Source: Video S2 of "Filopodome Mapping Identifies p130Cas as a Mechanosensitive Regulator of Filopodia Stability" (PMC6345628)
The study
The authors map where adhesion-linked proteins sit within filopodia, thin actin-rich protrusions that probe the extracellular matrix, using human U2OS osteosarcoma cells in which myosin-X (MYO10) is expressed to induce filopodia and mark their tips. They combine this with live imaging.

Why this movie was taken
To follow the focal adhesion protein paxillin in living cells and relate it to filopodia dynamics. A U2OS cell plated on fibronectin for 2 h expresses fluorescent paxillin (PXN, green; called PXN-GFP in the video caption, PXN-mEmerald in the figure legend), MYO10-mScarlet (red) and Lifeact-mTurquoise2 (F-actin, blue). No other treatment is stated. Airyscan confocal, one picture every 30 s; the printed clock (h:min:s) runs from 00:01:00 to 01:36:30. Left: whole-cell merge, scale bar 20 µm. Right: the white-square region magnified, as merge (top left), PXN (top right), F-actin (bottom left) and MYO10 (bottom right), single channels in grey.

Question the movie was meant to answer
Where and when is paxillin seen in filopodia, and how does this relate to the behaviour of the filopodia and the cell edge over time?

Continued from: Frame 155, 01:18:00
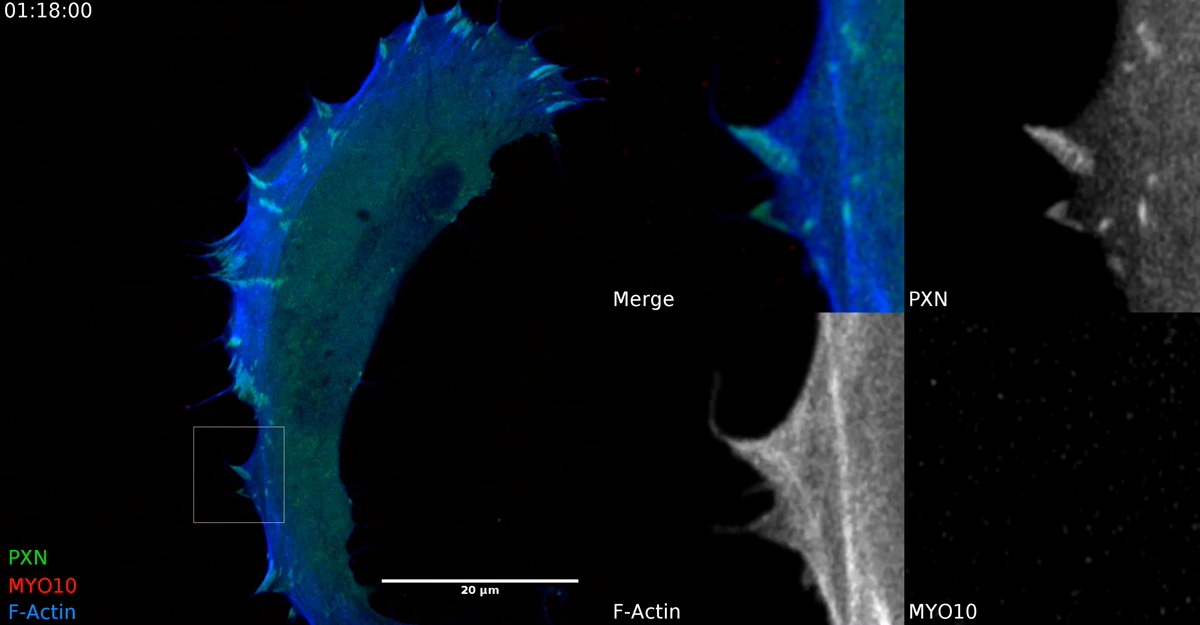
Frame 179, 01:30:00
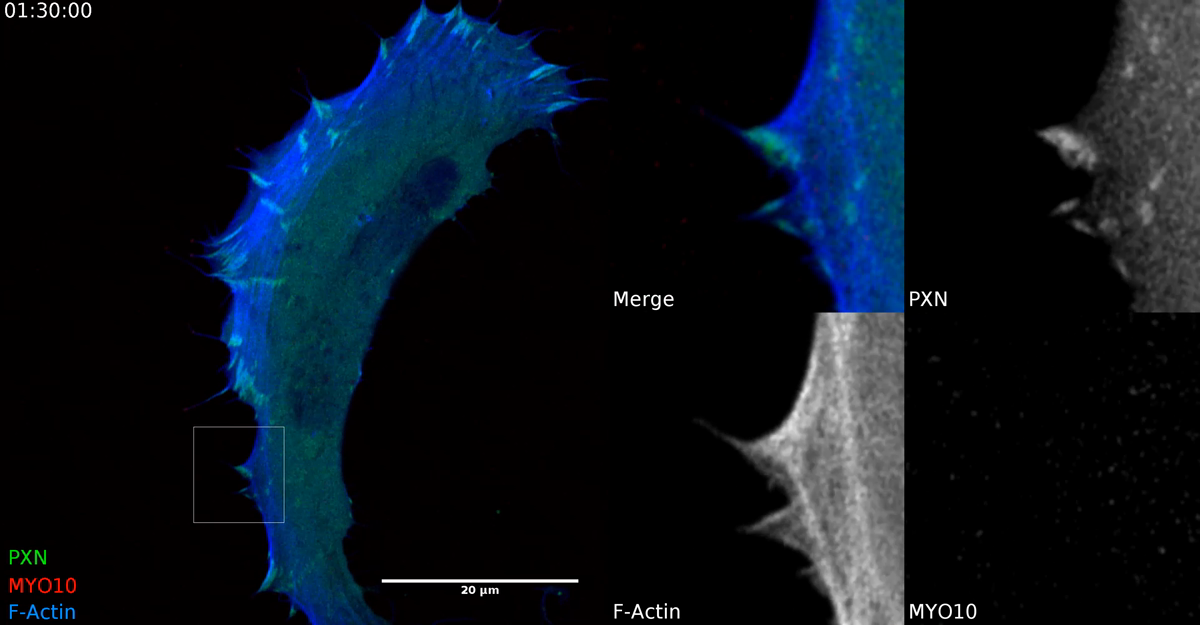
The shaft-derived upper adhesion is being trimmed from outside: its paxillin streak shortens by about 0.4 µm, steadily through these 12 min and almost entirely from the outer end. Its inner end barely moves, so partial disassembly is likelier than sliding of the whole adhesion. The lower wedge resolves into two separate streaks on opposite margins of its projection, and the bay between the adhesions deepens by roughly 0.5 µm. Remodelling under contractile pull could explain both. Deeper in the cell, the long actin bundle becomes less distinct and the paxillin spot on it dims, perhaps because local tension falls.

The curved upper filopodium is lost by 01:18:30, leaving a stub that points outward; it stays near 1 µm until about 01:24:30, reaches roughly 2.5 µm by 01:26:00 and shortens again. It still leaves the adhesion's outer end, so that root remains active even as paxillin recedes. Beside a paxillin spot lower on the edge, a small actin sheet gives rise to a spike nearly 2 µm long by 01:22:00, lost by 01:26:00. Without detectable paxillin or tip MYO10, it was probably poorly anchored.

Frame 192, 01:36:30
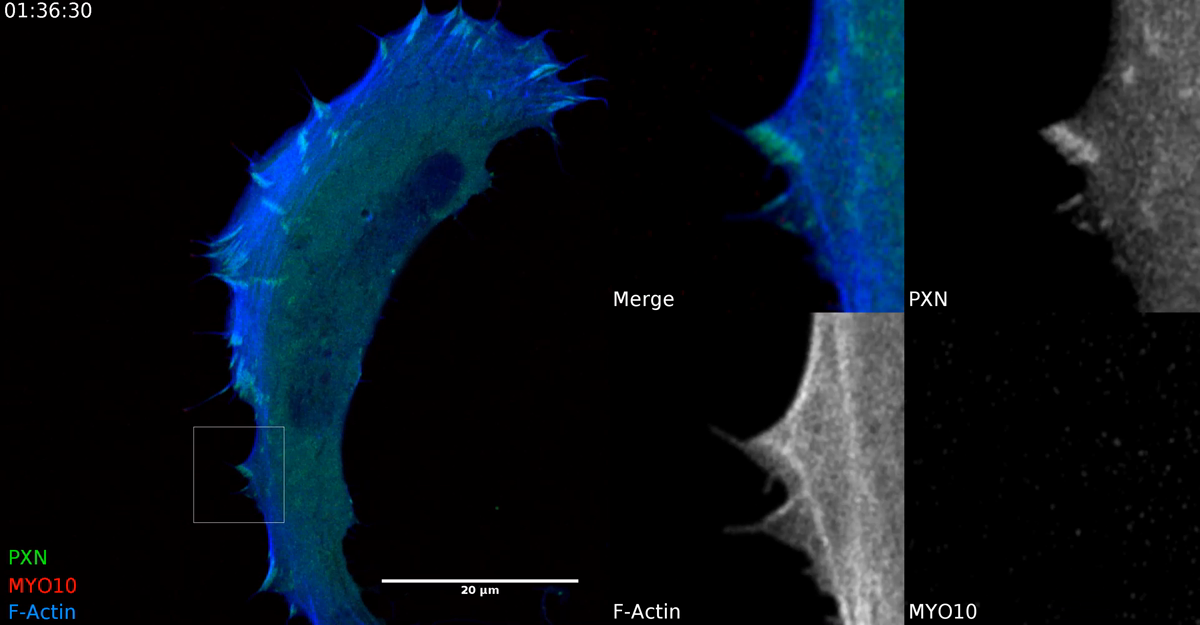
The upper, shaft-derived adhesion holds on to the end while the structures around it keep turning over. Its trimming has almost stopped: both ends stay nearly fixed and its paxillin keeps a grainy, uneven texture, so the earlier loss did not lead on to complete disassembly. The filopodium at its outer end remains a short spike of about 1.5 µm, while a thin actin tip extends slightly from the lower projection, whose outer paxillin streak dims.

Lower on the edge, the site that made a brief spike earlier makes another, roughly 1–1.5 µm long, by 01:33:00. It swings and is lost by 01:36:30 as the paxillin spot beside it fades, again fitting poor anchorage.

Across the movie, paxillin first visited filopodia as faint, passing spots near tips and in shafts, then built lasting shaft streaks that anchored an advancing and retreating edge. Meanwhile the whole cell moved: parts of the convex margin advanced by up to about 7 µm and the concave edge followed by several micrometres, confirming the convex side as the front. Late tips here lack detectable MYO10, but fluorophore bleaching could hide weak signal.

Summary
This U2OS cell explores fibronectin with actin-filled filopodia and anchors its contractile edge through adhesions that recruit paxillin, while its convex margin advances and its concave edge follows. The magnified edge began without filopodia (00:01:00) and first pushed out sheets. By 00:14:00 it made two filopodia with MYO10 near their tips and no detectable paxillin inside; paxillin marked footholds at their bases (00:21:00). Faint paxillin spots then entered both filopodia briefly (00:21:30 to 00:30:30). From about 00:24:00 to 00:47:00 the upper MYO10 tip stayed fixed while its base and the surrounding sheet moved, suggesting anchorage.

Faint paxillin flickered at that tip from 00:36:00 and in the shaft behind it by 00:41:30. As the sheet withdrew, it strengthened into a streak (00:45:30), and a second shaft followed by 00:47:30. Actin-rich sheet then spread between the shafts and enclosed most of both streaks by 01:00:30. The upper streak widened into a lasting focal adhesion (01:08:30). It remained as the edge withdrew, was trimmed at its ends until about 01:30:00, and then held to 01:36:30. Filopodial actin repeatedly folded back, was lost and regrew from its outer end.

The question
The movie answers this partly. Paxillin enters filopodia after they extend: shafts and tips lack it at 00:21:00, it then appears as faint, short-lived spots near tips and in shafts, and only later as strong shaft streaks (00:45:30 to 00:53:30). In the upper filopodium the streak follows a tip pause of about 20 min and grows as the edge retracts. The streaks stay fixed while the sheet advances around them (to 01:00:30), and the upper one holds a pointed projection as the edge withdraws (01:18:00 to 01:36:30). This order, elongation, overrun by the sheet and then widening, matches integrin shaft adhesions in fibroblasts (PMC4167701). Paxillin also forms spots at filopodial bases and under new sheets. One region of one cell cannot establish causation or frequency, and tip paxillin here is close to the detection limit.

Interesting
1. The upper filopodium kinks, shortens back to and regrows from the place where its MYO10 tip had paused (00:47:30 to 00:53:30), and the paxillin streak reaches outward close to it. An earlier, paxillin-poor tip adhesion may have primed that site. Confidence is high for the position, low for the mechanism. Imaging active integrin or talin alongside paxillin, with integrin-activation-deficient talin or MYO10 lacking its FERM domain, would test this.

2. The adhesion's outer end repeatedly gives rise to filopodia, with clear tip MYO10 at 00:56:00 and none detectable later (01:08:30 onward). It may retain an actin root or local assembly factors; in other cells MYO10 filopodia extend again from adhesion proteins at a paused tip (PMC5651867). Confidence is high for the repeated site, low for MYO10 independence, since bleaching or focus could hide signal. Faster volumetric imaging of a formin or VASP, plus local laser ablation of the adhesion, would help.

3. Faint shaft paxillin precedes the sheet's retreat, but its several-fold growth coincides with it (00:42:30 to 00:45:30). Tension may promote growth instead of first recruitment, although a delayed response to tip adhesion would look similar. Confidence is low. Traction-force imaging with acute myosin II inhibition could separate these explanations.

